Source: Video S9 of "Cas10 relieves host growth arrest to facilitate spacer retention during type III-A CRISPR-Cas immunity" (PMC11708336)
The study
The authors infect Staphylococcus aureus RN4220 carrying a plasmid-borne S. epidermidis type III-A CRISPR system (pCRISPR) with phage and test how the spacer's target and the Cas10 and Csm6 nucleases affect the infected host.

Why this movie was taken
It is one of a set comparing spacers and mutants. These cells carry pCRISPR(cas10HD), in which Cas10 lacks its ssDNase activity (Csm6 is intact), and spacer spc47, matching a late-expressed phage transcript (gp47). The phage, ΦNM4γ4gfp, carries gfp, so green reports phage gene expression in a cell; grey is phase contrast. Single panel, microfluidic chamber, 37 °C, 100x. Methods: about 2 h in medium, phage flowed in for 20 min, then medium again; phase every 2 min, GFP every 10 min. Printed labels run from '0 min pre-infection' to '600 min post-infection'; the counter may restart at infection (361 frames at 2 min would be 720 min). Scale bar 10 µm.

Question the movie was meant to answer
After phage is added, which cells become green, and what happens to the division and survival of green and non-green cells?

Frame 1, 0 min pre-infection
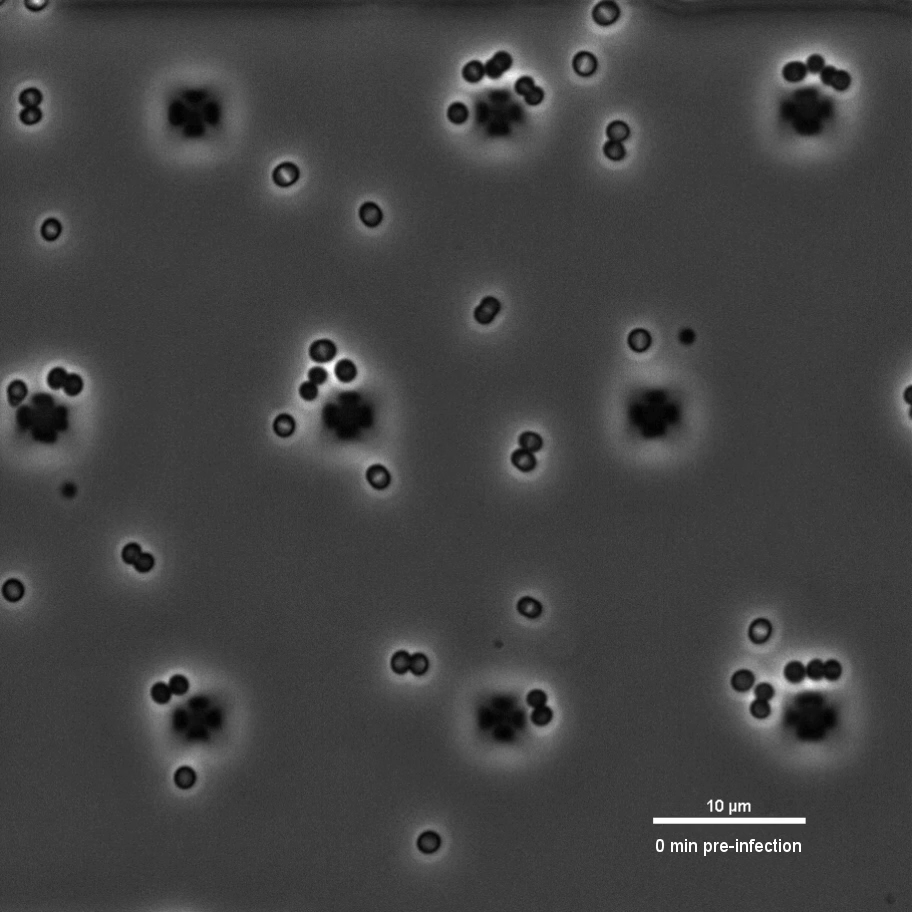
The cells are *Staphylococcus aureus*, round bacteria that grow, build a septum across the middle and split in two. Each carries a type III-A CRISPR system, in which a Cas10-Csm complex uses a guide RNA to recognise phage transcripts rather than phage DNA directly. From other work, target binding normally switches on two Cas10 activities: its HD domain cuts single-stranded DNA, and its Palm domain makes cyclic oligoadenylates that activate Csm6, an RNase that degrades host and phage transcripts alike. Here the HD activity is gone, so defence rests mainly on Csm6, with Csm3 cutting the bound target RNA. Because spc47 matches a late transcript, the alarm should sound only after the phage has begun expressing and probably copying its genome. The experiment asks whether such a cell lyses, stalls or recovers, and whether its neighbours benefit.

For now the population is uninfected and apparently healthy. Cells sit singly, in pairs or in small groups, many beside the dark cross-shaped structures, which are probably chamber supports. Several single cells show a pale band across the middle, likely a forming septum, and many pairs are still joined after division, so the cell cycle is unsynchronised. No cell shows GFP, as expected before phage arrives.

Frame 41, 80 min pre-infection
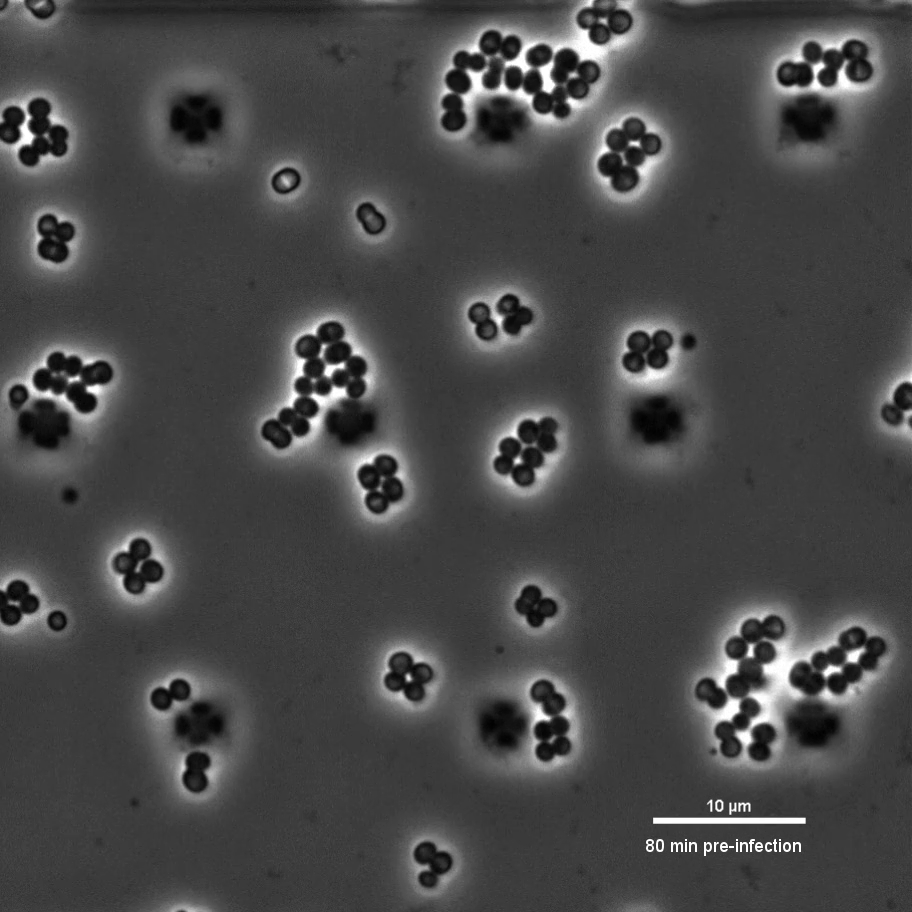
The bacteria are growing exponentially in fresh medium, so the CRISPR system is evidently not holding them back. This fits a Csm6 that stays off until phage RNA is recognised. Several single cells have become groups of four and some pairs groups of about eight, so the fastest lineages have doubled roughly every 40 min. Daughters stay together in compact squares and clusters, as expected because *S. aureus* places successive septa at about right angles and its daughters often remain attached by their walls.

Growth is uneven. One pair beside a support has not divided, the single cell below it split only late, and two isolated cells have lagged: one is now pinched in the middle, while the other still has its pale band after 80 min. That band is therefore not a reliable sign of imminent division, contrary to my earlier reading. These laggards are probably still leaving lag phase or are damaged, so slow division later need not mean Csm6-induced arrest. No GFP is visible.

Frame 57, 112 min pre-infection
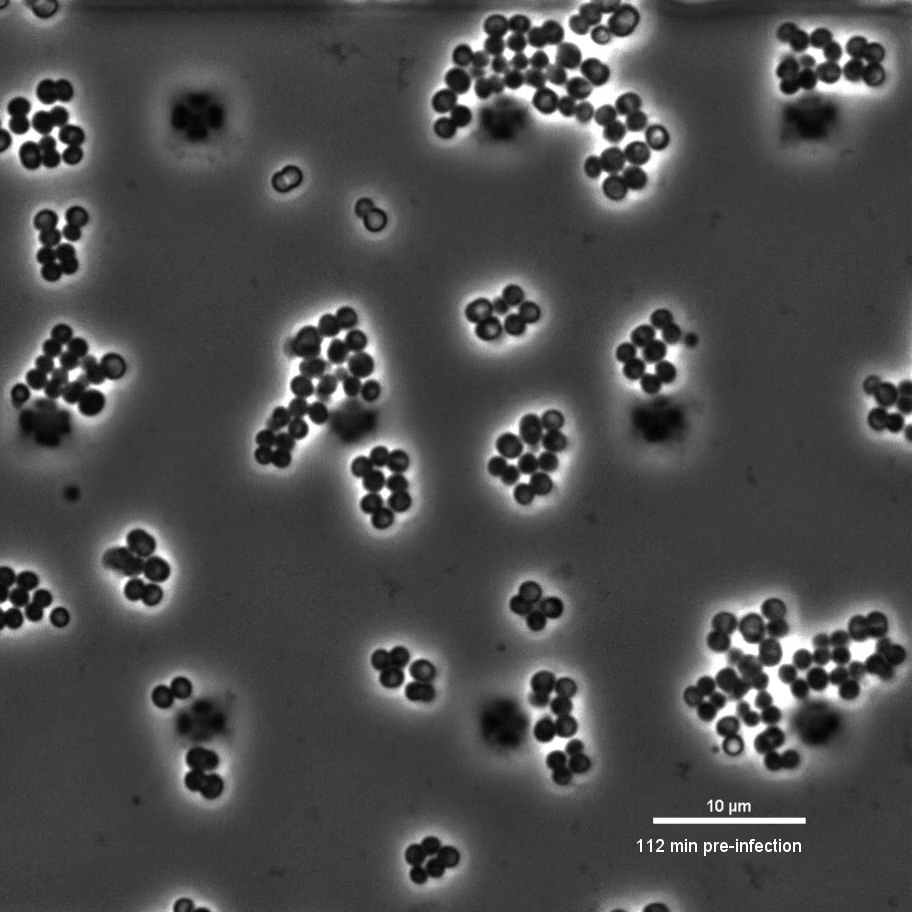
The population keeps growing exponentially just before phage arrives. Many clusters complete about one more round of division in these 32 minutes, so cells carrying an idle CRISPR system can still cycle quickly. The foursome above a support becomes about eight within roughly 15 minutes, suggesting that closely related cells keep partly similar division timing. Expansion also pushes the large upper colony against its neighbour, so lineages will become harder to follow.

The laggards are waking at different rates. One isolated cell has split into two, and the one with the persistent pale band now has two lobes. I dismissed that band too readily: it probably was a septum, in a very slow cell. One foursome and one pair beside a support have still not divided.

A few cells look enlarged or pale with sharp rims, including one at the edge of the large lower colony. They may be damaged or slightly lifted out of focus, but phage cannot be the cause yet. No GFP is visible.

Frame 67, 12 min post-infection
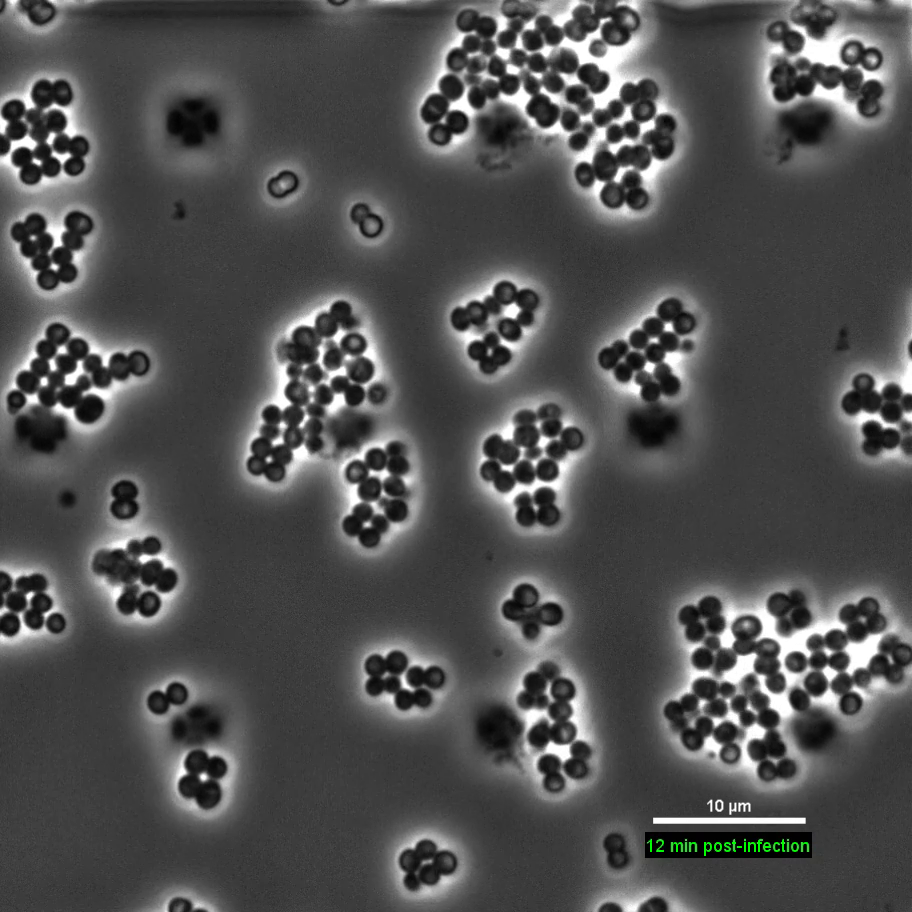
The bacteria are now meeting phage but still behave like uninfected cells. Most clusters keep dividing across the switch, and the counter restarts at infection. In one central cluster, the two lowest cells become four within a single 2-minute step, between 4 and 6 min, and cells in the cluster above it split in the same step. Such abrupt separation fits other work showing that *S. aureus* daughters pop apart within milliseconds when the wall around a finished septum cracks (PMC4999543), so these divisions were prepared before infection.

No cell shows GFP, but the fluorescence overlay stays blank up to this point, so its absence says little about early phage expression. Some phage may already have adsorbed and injected DNA, but transcription, translation and GFP maturation take time, and the late gp47 transcript has probably not triggered Csm6 widely.

Two pairs appear in open spaces, probably carried there by flow. The slow isolated pairs and one foursome remain undivided, a delay that predates phage. An enlarged, sharp-rimmed cell at the left split before infection, so that look did not reliably indicate damage, as I had suggested.

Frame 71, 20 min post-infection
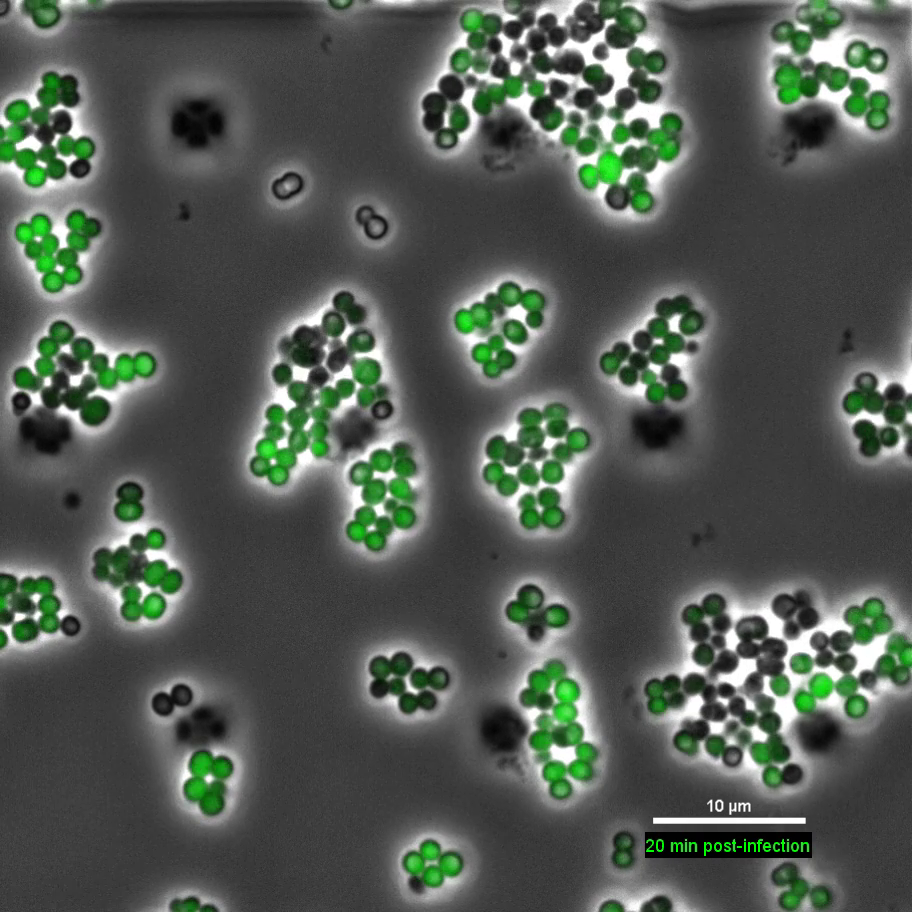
Phage genomes have entered most small clusters and are being expressed: GFP now fills many cells. With the target transcribed late, CRISPR is not expected to block earlier phage genes, so GFP reports infection but not yet gp47 recognition or Csm6 activation. This is the first fluorescence image shown after phage arrives, so the sudden appearance sets only a latest time for the onset of expression, 20 min.

Infection is uneven. Exposed clusters and the margins of large colonies are brighter, while many interior cells stay dark, probably because outer cells intercept phage first. The undivided pair beside a support and the two pale pairs in open space are also dark, although fully exposed. Low metabolism or poor adsorption could explain this, or infection may simply be later.

Nearly all clusters keep their shape and cell number over these 8 minutes, with no clear lysis, so it is too early to call arrest. A small GFP-positive group appears near the lower edge between 18 and 20 min, probably carried in already infected.

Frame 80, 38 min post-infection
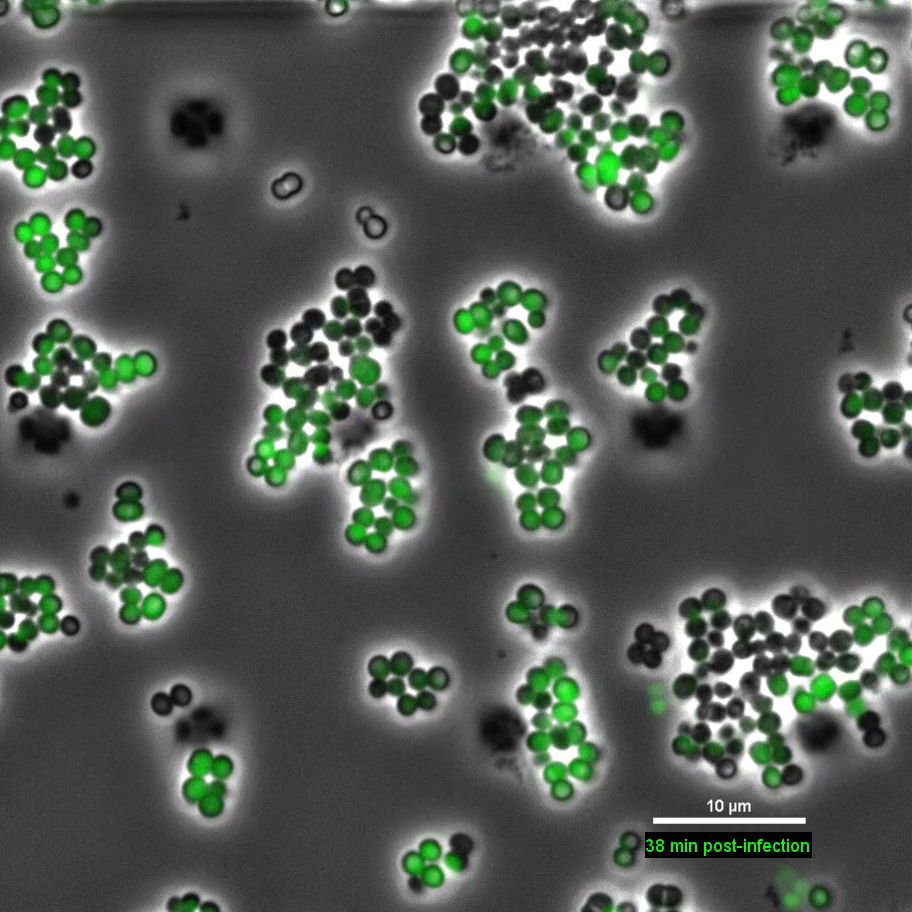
Infected bacteria have largely stopped dividing, while some cells that were dim or GFP-negative at 20 min still grow. Strongly GFP-positive clusters keep nearly the same members and arrangement for 18 minutes, close to half the fastest pre-infection doubling time, and swell only slightly. By contrast, the ends of the large upper colony and the left-central colony that were dark at 20 min gain cells and spread outward. Csm6 degrading host and phage RNA after gp47 recognition could cause this stall, but phage takeover alone could too, so the pause does not yet show immunity. No clear lysis is visible, and brightly labelled cells stay intact.

The dark foursome now between the two central clusters was probably carried in by flow, and the dark cells beside the lower foursome also look like arrivals. They cannot be called uninfected: the GFP shown here was recorded at 20 min, so cells that moved since look dark and leave signal behind, as beside the large lower colony. For the same reason the growing cells may have become infected meanwhile. The two pale isolated pairs remain undivided and showed no GFP at 20 min.

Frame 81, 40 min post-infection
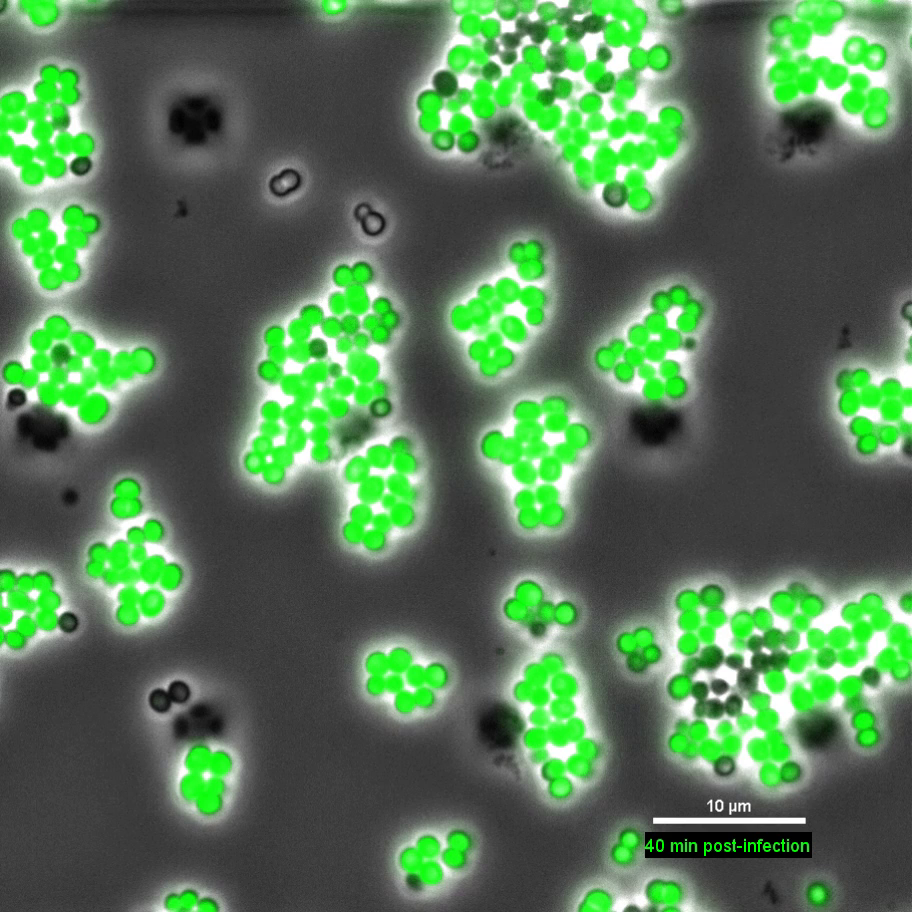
Phage gene expression has now taken hold in nearly all the bacteria. GFP rises sharply across the clusters, but this step covers the 20 minutes since the previous fluorescence image, at 20 min, not 2 minutes. The infected cells have therefore made or matured much more reporter since then, so any Csm6 response has not fully prevented its accumulation. Because the signal is saturated and GFP is stable, it cannot show whether synthesis continues.

The growing ends of the large upper and left-central colonies are now mostly GFP-positive, so the growth seen there up to 38 min probably included early infection. The packed interiors of the two largest colonies, and a few cells inside the left-central one, stay dim, consistent with delayed phage access. The pale isolated pairs remain negative, and the undivided pair beside a support shows at most a trace of signal in one cell.

The dark foursome has left the gap between the central clusters, and a GFP-positive group now sits above the upper one, possibly the same cells relocated by flow. No clear lysis is visible.

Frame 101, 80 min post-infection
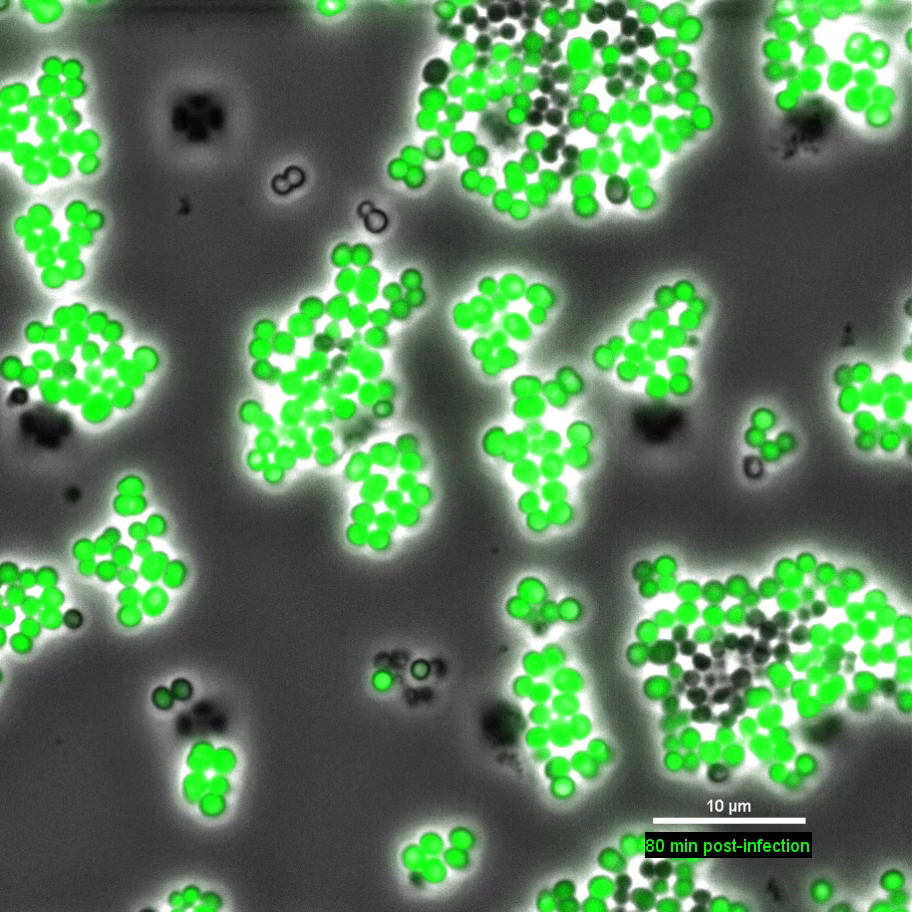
Most infected bacteria are now held in a non-dividing but intact state, and one cluster shows the first clear lysis. In the isolated cluster below the left-central colony, one cell has collapsed and others look hollow by 60 min, and by 80 min only two GFP-bearing cells remain among collapsed remnants. Burst envelopes releasing GFP suggest that phage completed its lytic cycle there. Because these are probably siblings, they may share a failed defence, such as a lost or mutated pCRISPR, or simply took in more phage. Most other GFP-positive clusters keep nearly the same cells for 40 minutes while swelling slightly, consistent with Csm6 blocking late phage production and host growth together, though the movie alone cannot prove it.

Dim or GFP-negative cells inside the large colonies hardly change in number up to 60 min, then begin to increase, and both colonies spread, so protected cells probably still divide and push infected ones outward. The once-negative pair beside the support is clearly GFP-positive at 60 min, so it was infected or expressed phage genes late. The pale isolated pairs remain negative and undivided.

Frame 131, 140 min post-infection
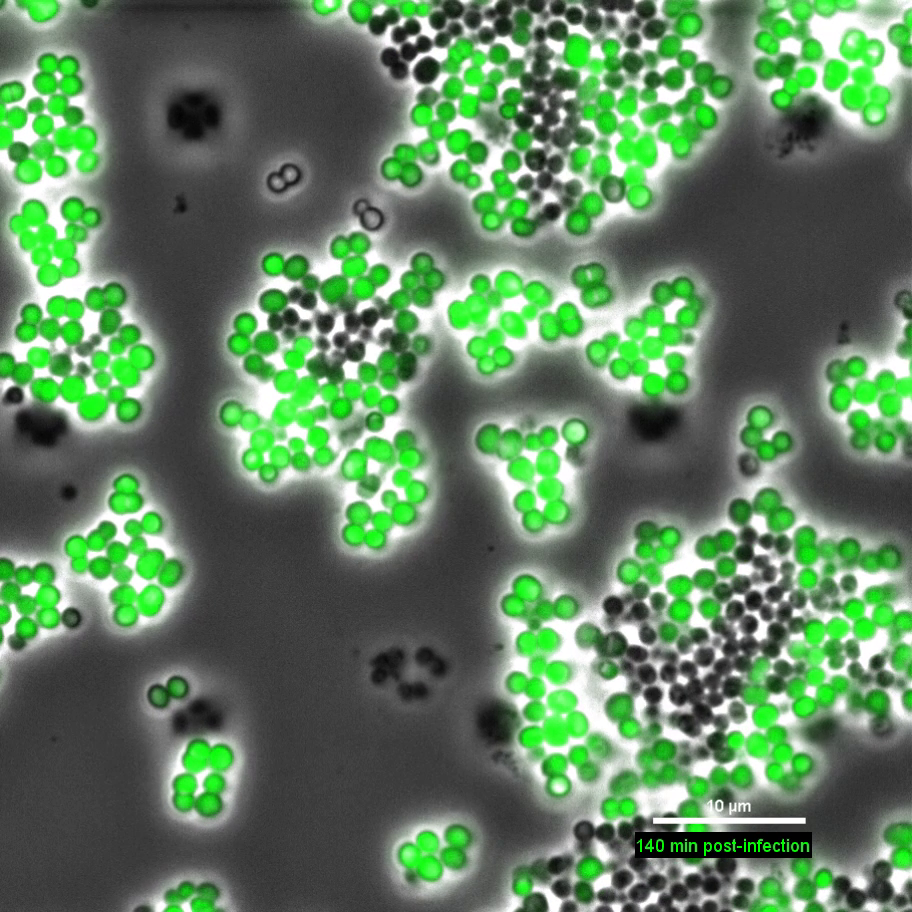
The population is splitting into two fates: GFP-bright cells stay stalled while GFP-negative cells multiply. In the large lower colony the negative core roughly triples in an hour, from about 20 to about 60 cells, a doubling time near 40 min and so about as fast as the fastest growth before infection. Its small cells push the larger, bright ones outward and apart. A dark core also expands in the left-central colony from about 100 min. These are probably descendants of cells that phage never reached, though early clearance followed by GFP dilution could contribute.

The dividing cells touch infected ones yet remain negative, which suggests that stalled cells release little phage; Csm6 arrest would explain this, and flow would remove free phage. In the lysed cluster the last two GFP-bearing cells are lost by about 100 min, without obvious spread. Most bright clusters neither multiply nor burst, but the arrest is not instantaneous: in the group beside the lower-left support one infected cell, slowly elongating since about 50 min, shows a septum by 100 min, and its halves are still joined at 140 min. GFP fades in some cells, perhaps from reduced synthesis or bleaching, but their division has not resumed.

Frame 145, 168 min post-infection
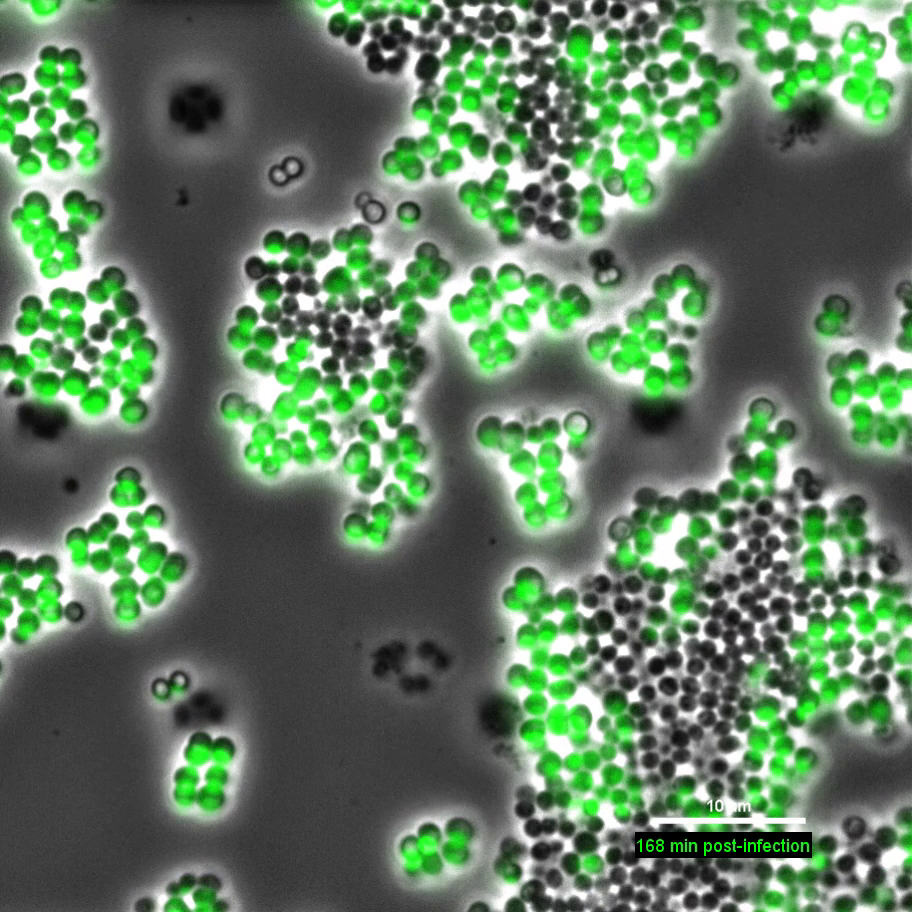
The uninfected or protected lineage keeps winning space while infected cells stay arrested. The negative core of the large lower colony gains many small, dividing cells in 28 minutes, and the colony now meets its neighbour below. A small dark core also grows inside the bright cluster at the far left. By contrast, isolated GFP-bearing groups, such as those near the lower edge, keep the same members. No wave of infection enters the dividing cores, further evidence that arrested hosts release little infectious phage. A continuing Csm6 response would explain the stall, but lasting phage damage could too.

Arrest does not guarantee survival. In the lobe below the left-central colony, two enlarged infected cells collapse between 146 and 152 min and carry almost no GFP at 160 min, an abrupt loss that looks like late lysis. The labelled pair between the central clusters also has no GFP by 160 min, and one cell looks shrunken and dark and its partner pale, suggesting death. The pair beside the support turns pale and sharp-rimmed, through damage or lifting from focus. These losses bring no visible new infection nearby.

Crescent-shaped GFP reflects drift since the fluorescence image at 160 min, not local loss of reporter.

